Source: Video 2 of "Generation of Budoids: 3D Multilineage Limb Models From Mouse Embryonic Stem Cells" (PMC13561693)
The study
A methods paper. The authors treat mouse embryonic stem cells (129/SvEv line) for 7 days in flat culture to obtain a mix of cells resembling limb bud mesoderm, surface ectoderm and apical ectodermal ridge (a limb signalling centre). They then dissociate the culture and move the cells to low-attachment 96-well plates for 5 days of free-floating 3D culture, without embedding.

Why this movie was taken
It is the reference time-lapse for the 3D stage. Brightfield only, no fluorescent marker; one field of one U-bottom well, single panel. The protocol seeds about 9,000 cells in 100 µl of medium with FGF-8b and Wnt-3a on day 7. The printed clock counts from the start of differentiation and runs from 7 days 0 h to 12 days 0 h; 121 frames, so about one per hour. Media changes were at 8 days 23 h and 11 days 1 h; in the protocol, half the medium is replaced with medium lacking the added factors. Scale bar 500 µm.

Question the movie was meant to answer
What do the seeded cells do over five days in the well, and how do their arrangement, size and shape change, if at all?

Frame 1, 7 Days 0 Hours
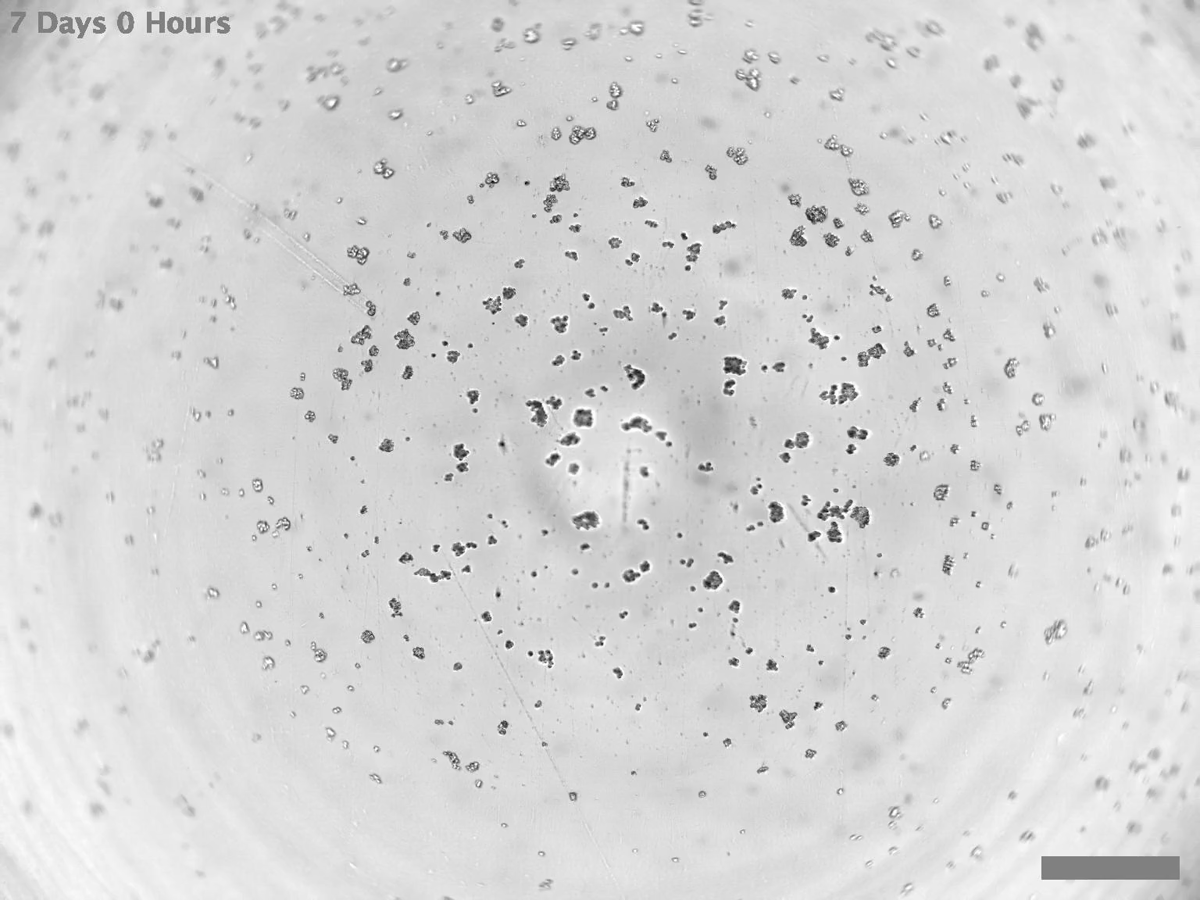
The well holds a mixed population derived from mouse embryonic stem cells: cells resembling limb bud mesoderm, surface ectoderm and apical ectodermal ridge, which brightfield cannot tell apart. In the embryo, ridge FGFs keep the underlying mesoderm growing and undifferentiated, while Wnt signalling supports the ridge and restrains cartilage formation. The added FGF-8b and Wnt-3a probably stand in for those signals until the medium changes dilute them. Dissociation has erased the neighbour relations made in flat culture. The low-attachment surface denies the cells a substrate, so cadherin adhesion between cells should dominate, and the curved floor lets gravity bring them together. The movie asks whether these cells can build a tissue from that start, and what size and shape it takes.

At present the population is dispersed, with no common aggregate. Single cells and knobbly clumps, mostly a few cells to perhaps a few dozen and under about 100 µm across, lie scattered over the well floor. The cells stay rounded, without spread edges, as expected where they cannot attach. Individual cell outlines still bulge from the clumps, so the clumps have not compacted. They may be remnants of incomplete dissociation or contacts re-formed while settling; one frame cannot decide.

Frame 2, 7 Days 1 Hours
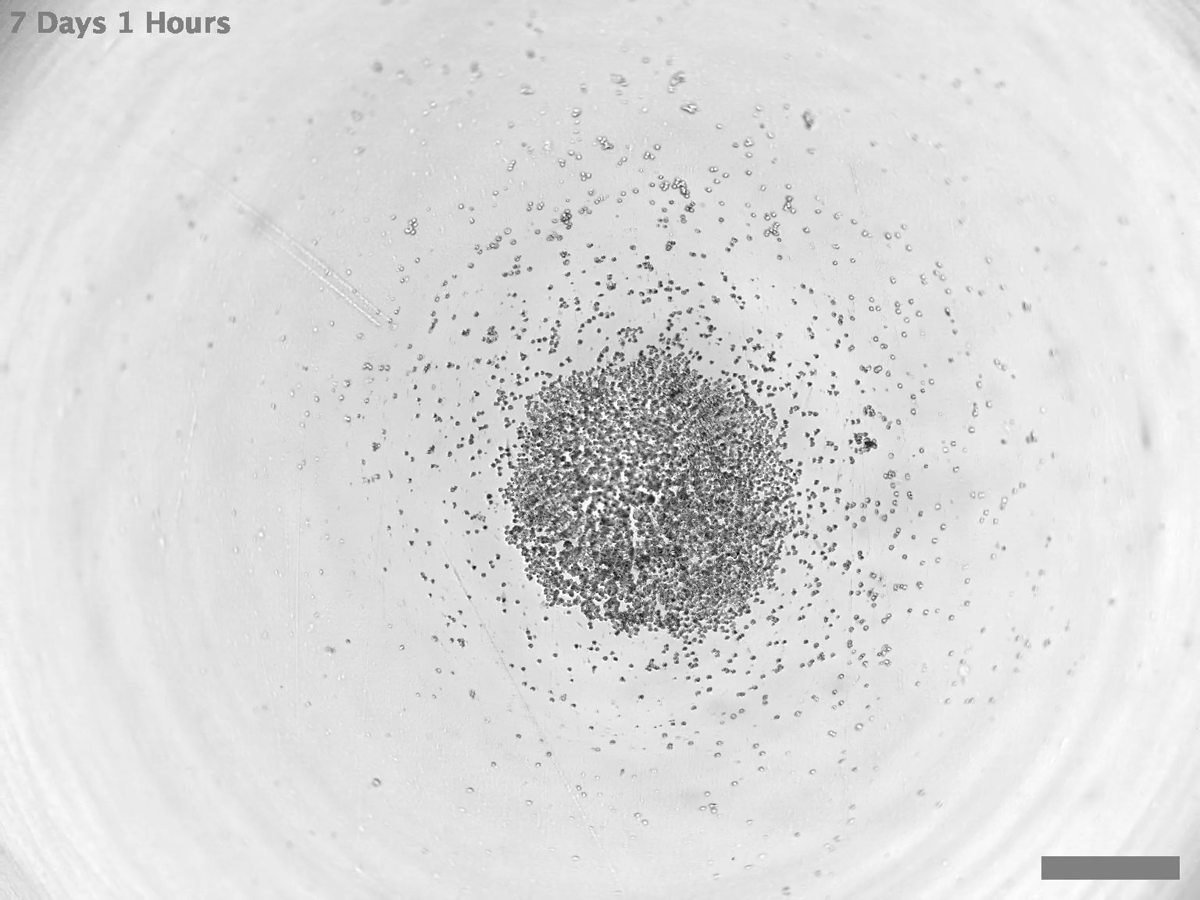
The cells have collected at the lowest part of the well as a loose, roughly circular sheet about 1 mm across, within one clock hour. Cell crawling is an unlikely cause: the cells have no substrate to grip, and travelling hundreds of micrometres in an hour is too fast for it. Settling down the curved floor, perhaps helped by handling or a spin, fits better.

This is crowding, not yet tissue. Thousands of round cells remain individually visible, with gaps between them and a ragged edge, and many single cells still lie outside. Contact is now widespread, so cadherin bonds can probably begin to form.

Far more cells are visible than before, so the first frame did not represent the whole seeded population, and its clumps are not simply the building blocks of this sheet. Most cells may still have been suspended, or the well may have been mixed or reloaded between frames; proliferation cannot explain such a rise in an hour.

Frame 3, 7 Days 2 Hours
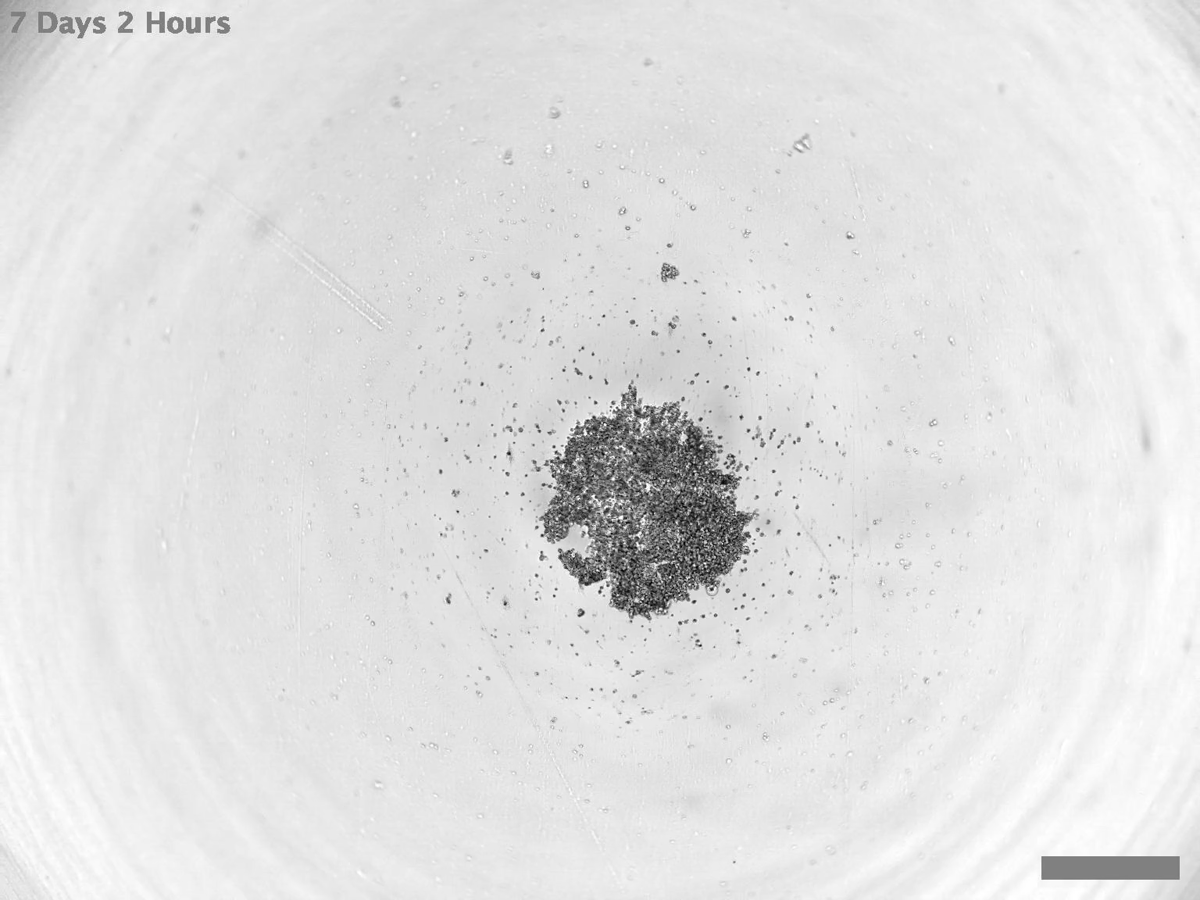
The cells are beginning to hold together as a sheet that draws inward. It has shrunk from about 1 mm to 0.75-0.8 mm across, roughly halving its area in an hour, while most of the surrounding single cells have disappeared, probably by joining it. Fewer gaps and a darker mass mean the cells are packing closer and probably stacking in layers.

Sliding downhill alone should leave a smooth, round heap. Instead, the edge has broken into lobes and short strands, with a deep notch on one side, and the cells stay grouped in coherent patches. That suggests neighbours now adhere and pull on each other, tearing the sheet where contacts are weak. Cadherin bonds with actomyosin tension are the likely basis, though brightfield shows neither, and gravity probably still contributes.

Individual round cells remain visible throughout, so this is early aggregation without full compaction. Many of the remaining outliers look small and may be dying cells or debris.

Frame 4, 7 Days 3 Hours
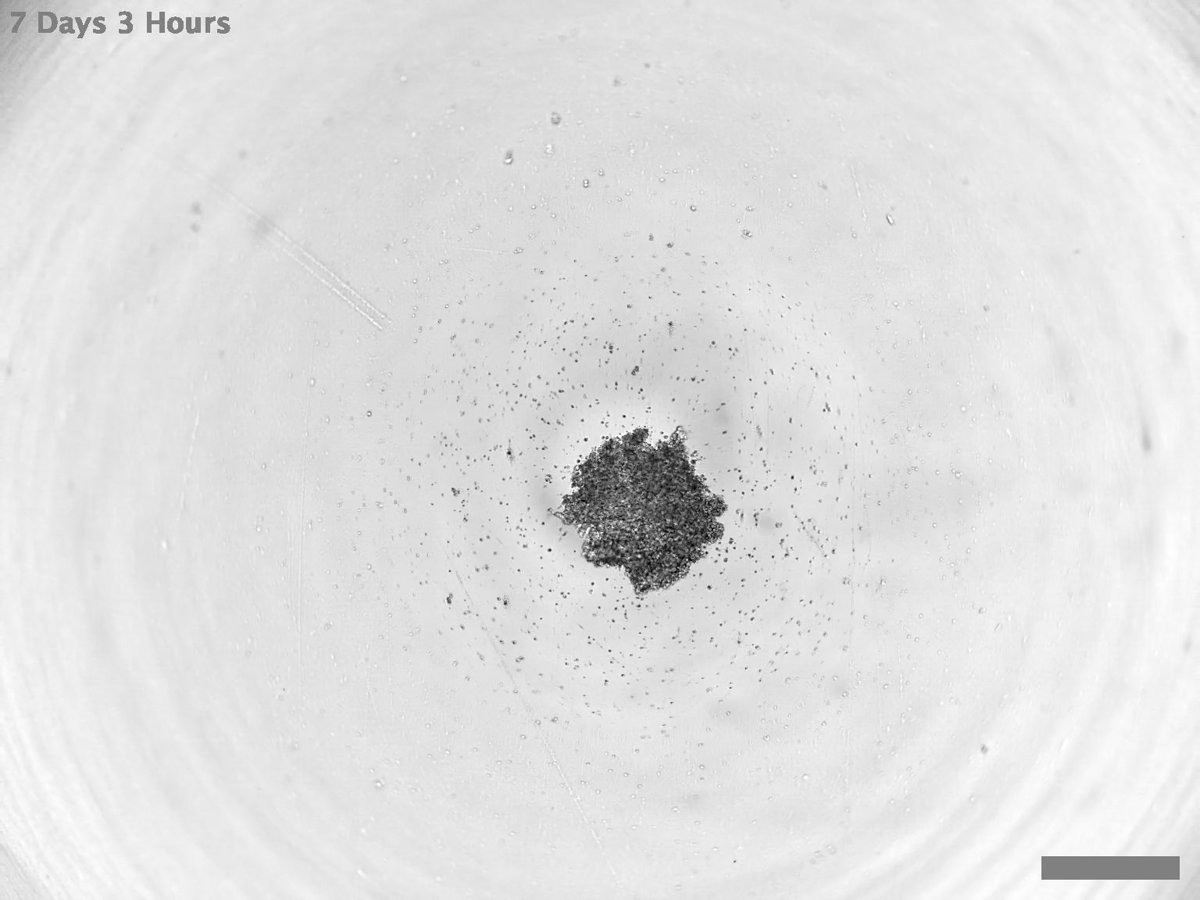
The aggregate is contracting as one connected body: it has drawn in from 0.75-0.8 mm to about 0.6 mm across, losing some 40% of its area. Its interior gaps have mostly closed and the deep notch in its side has largely sealed, leaving only a looser patch. Cells there have probably made new contacts across the gap.

The loose cells and particles strengthen the case for adhesion and tension. Many remain scattered on the same curved floor, while the connected mass retracts. Gravity alone should carry both inward, although small or dead particles settle poorly. Cadherin bonds coupled to actomyosin remain the probable machinery.

The mass is darker and individual cells are harder to resolve inside it, consistent with tighter packing and a thickening, multilayered structure; cell loss could contribute to the smaller area but would not explain the darkening. The outline is still lobed and bumpy, so surface tension has not yet rounded it into a smooth spheroid.

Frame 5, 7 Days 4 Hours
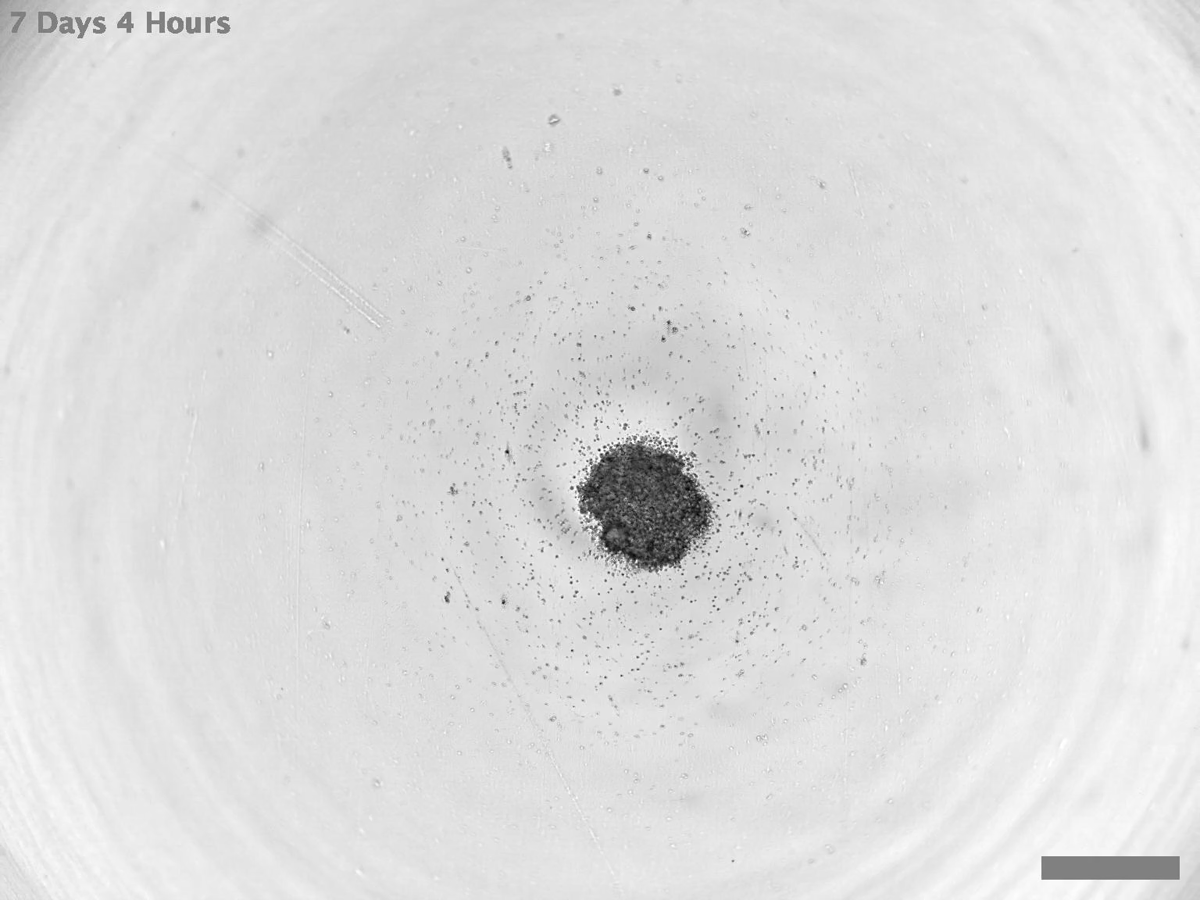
The aggregate is now rounding up as well as contracting, behaving more like a cohesive, viscous tissue. It has drawn in from about 0.6 mm to 0.47 mm across, losing roughly a third of its area, and its lobes and strands have merged into a nearly circular outline. Cells at projecting edges have probably been pulled in as the tissue maximises cell-cell contact, with cadherin adhesion and cortical actomyosin tension supplying the effective surface tension. About 9,000 cells of typical size would fill a compact sphere only about 250 µm wide, so this is probably still a flattened disc with contraction left to go.

A fringe of separate round cells now surrounds the rim, partly in the area just vacated. They are probably weakly adhesive or dying cells left behind or shed, though some may have rolled in from outside. The pale, rounded patch near the former notch could be a thinner spot or a separate cluster; brightfield cannot say which.

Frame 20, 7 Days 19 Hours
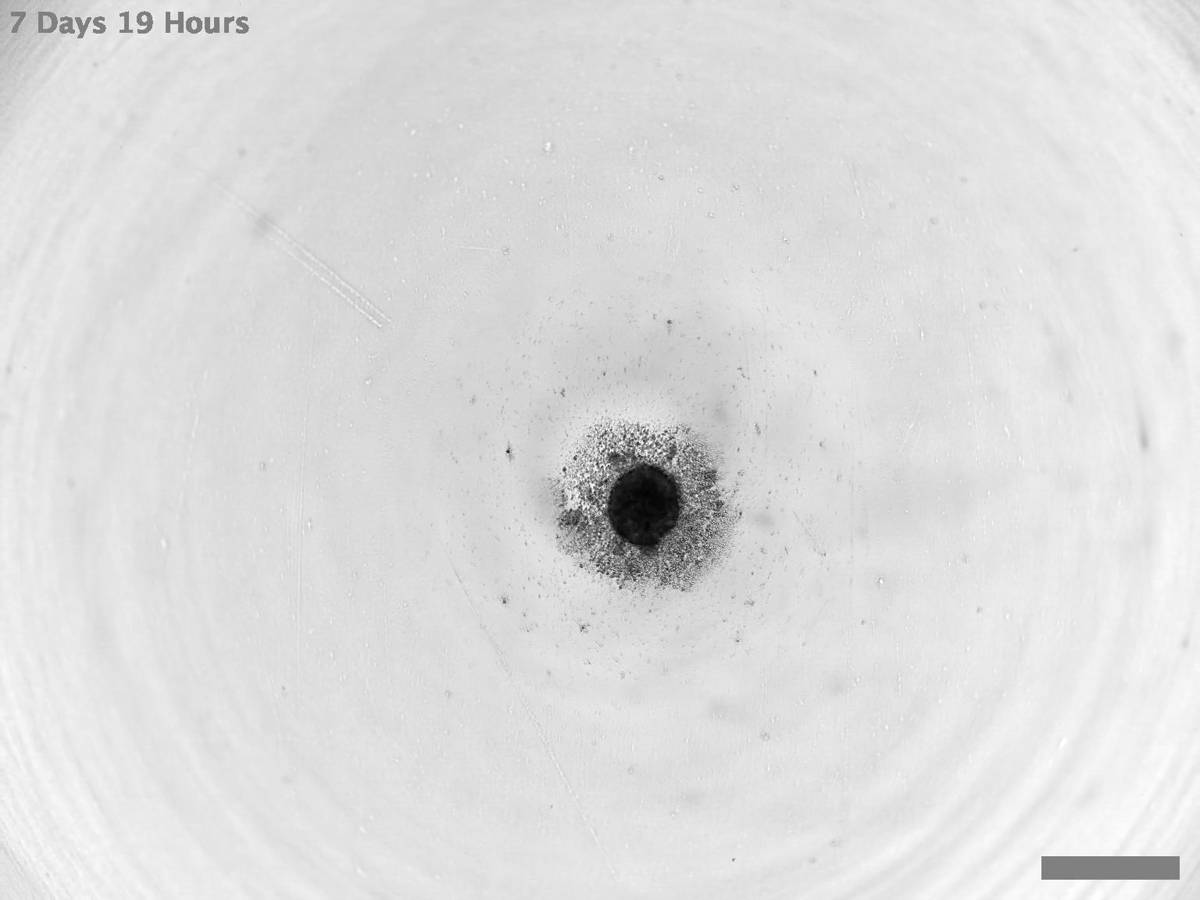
The aggregate has compacted into a dense, smooth-edged spheroid while a large population of loose cells gathers around it without joining. The core narrowed from 0.47 mm to about 0.28 × 0.31 mm, mostly by 7 d 9 h, then slowed, as expected when adhesion and cortical tension approach balance with the cells' resistance to packing. Individual cells no longer show inside it. Its darkening despite the smaller footprint suggests that the flattened disc has thickened, though its height is unseen.

The loose halo was already broad by 7 d 6 h and is now about 0.6 mm wide. Scattered cells drifting inward can account for it: over the first seven hours the outer floor lost about as much cell-covered area as the halo gained. Large-scale shedding from the core is therefore not required, though overlap within the dense halo could hide some. The loose cells are probably dying after dissociation, or failing to adhere; brightfield cannot distinguish these. In other budoid experiments ridge-like cells aggregated poorly and ectodermal cells were depleted (PMC12662206), so some could be of those types, but that is a guess here. Small dark clumps, prominent in the halo from about 7 d 16 h, may be secondary aggregates of surviving cells or sticky debris.

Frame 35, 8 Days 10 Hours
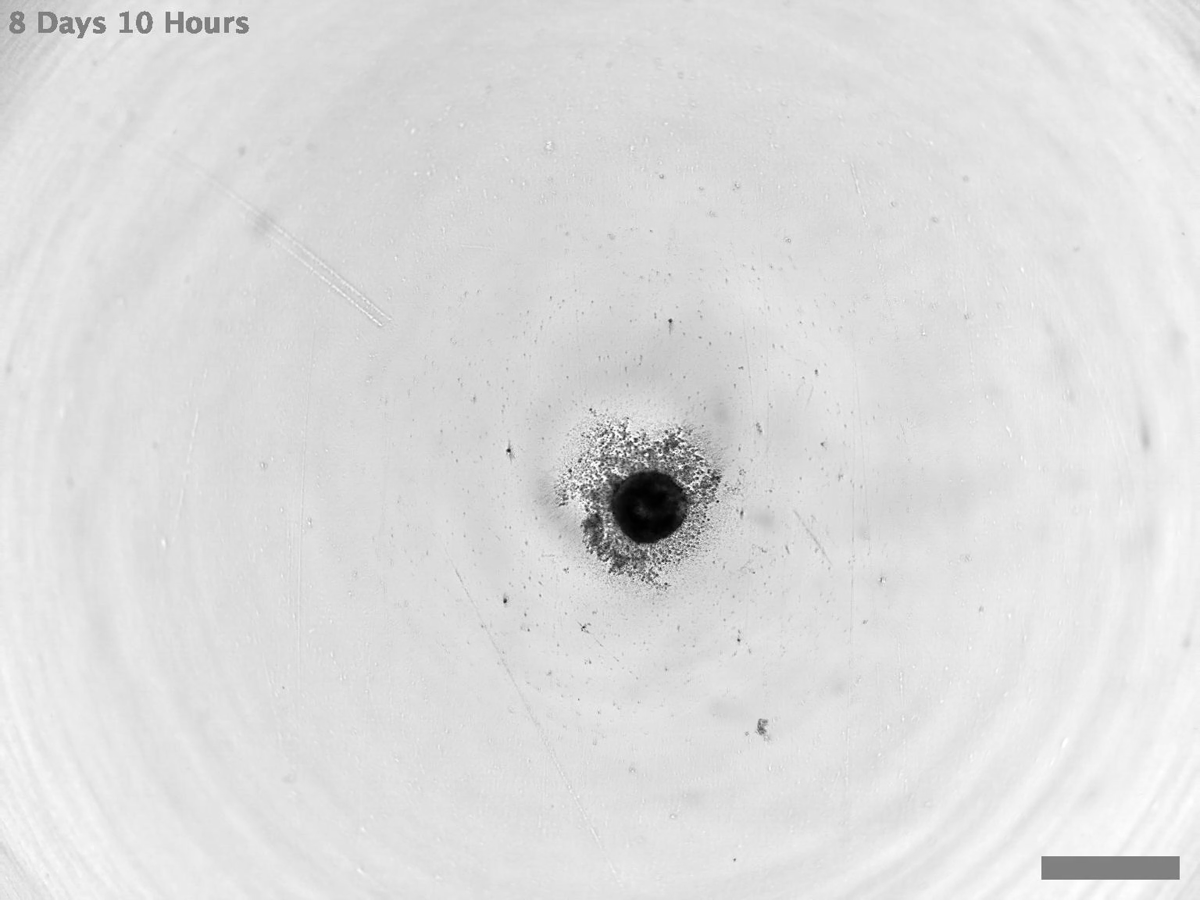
The core has finished rounding up and has tightened slightly. It has gone from a slightly elongated 0.28 × 0.31 mm to nearly circular at about 0.28 mm, and its projected area fell by roughly a tenth, mostly by 8 d 5 h, as the bump on its margin was smoothed away. Cells have probably rearranged under tissue surface tension, behaving like a slow viscous fluid. The small loss suggests that compaction, shedding or death outweighs any division at this stage; unseen height could also hide growth. The paler centre could be light focused by the smoother sphere, so it is not evidence of a cavity.

The halo has become patchier, with bare notches, thinner areas and branching clumps, and it is beginning to lose pieces at the core. Between 8 d 5 h and 8 d 7 h the core shifts toward one flank and the clumped cells there disappear, leaving a bare sector; when the core moves back, mostly fine separate material shows in that place. Cells may have been pulled into the core, pushed aside or covered by it. Area rose only slightly across this event, partly with a focus change, so uptake is possible but small. On the opposite flank, dark clumps have gathered and shifted toward the core. Some halo cells may still adhere to each other, though dying cells and debris also stick together.

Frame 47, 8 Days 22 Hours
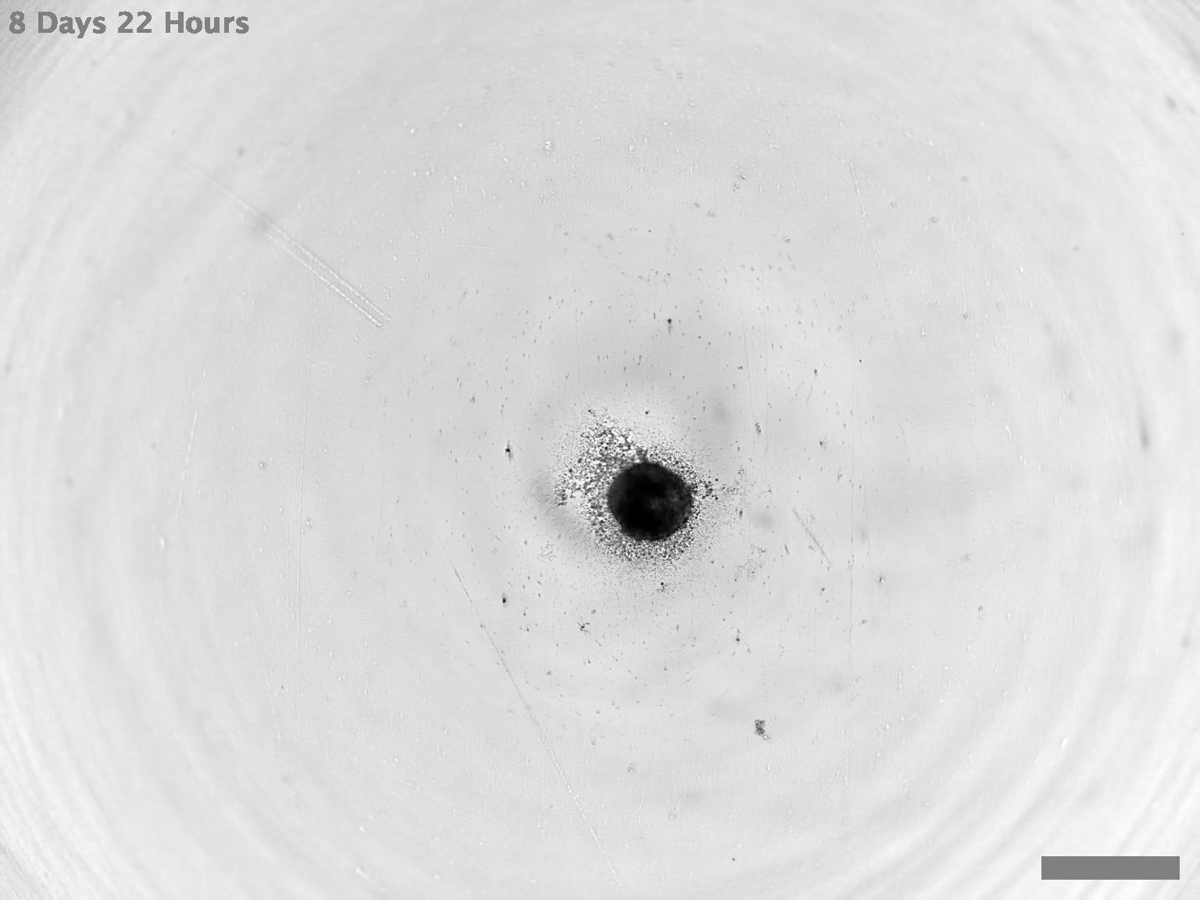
The core is growing, probably in part by taking in clumped cells from its halo. A dark clump on one flank disappears between 8 d 12 h and 8 d 14 h, after the core shifts briefly toward it; the core's area rises by about 5-6% over the four hours that include this loss. Then, from 8 d 18 h to 8 d 22 h, the clumped cells on the opposite side draw in and largely vanish, while the area rises by only about 3%. It had risen as much in the four quiet hours between. Over the whole interval the core widens from about 0.27 × 0.29 mm to 0.28 × 0.31 mm, at roughly 1% of its area per hour.

Uptake therefore fits the first step best, helped by a slightly bumpier outline, while the steady background rise points to division or relaxation as well. Passage of cells beneath the core cannot be excluded. Cohesive pieces leaving together suggest that part of the halo is still adherent and contractile, whereas the fine, separate material that remains is more likely dead or weakly adhesive. The medium change at 8 d 23 h has not yet happened, so it cannot have cleared the halo or triggered this growth.

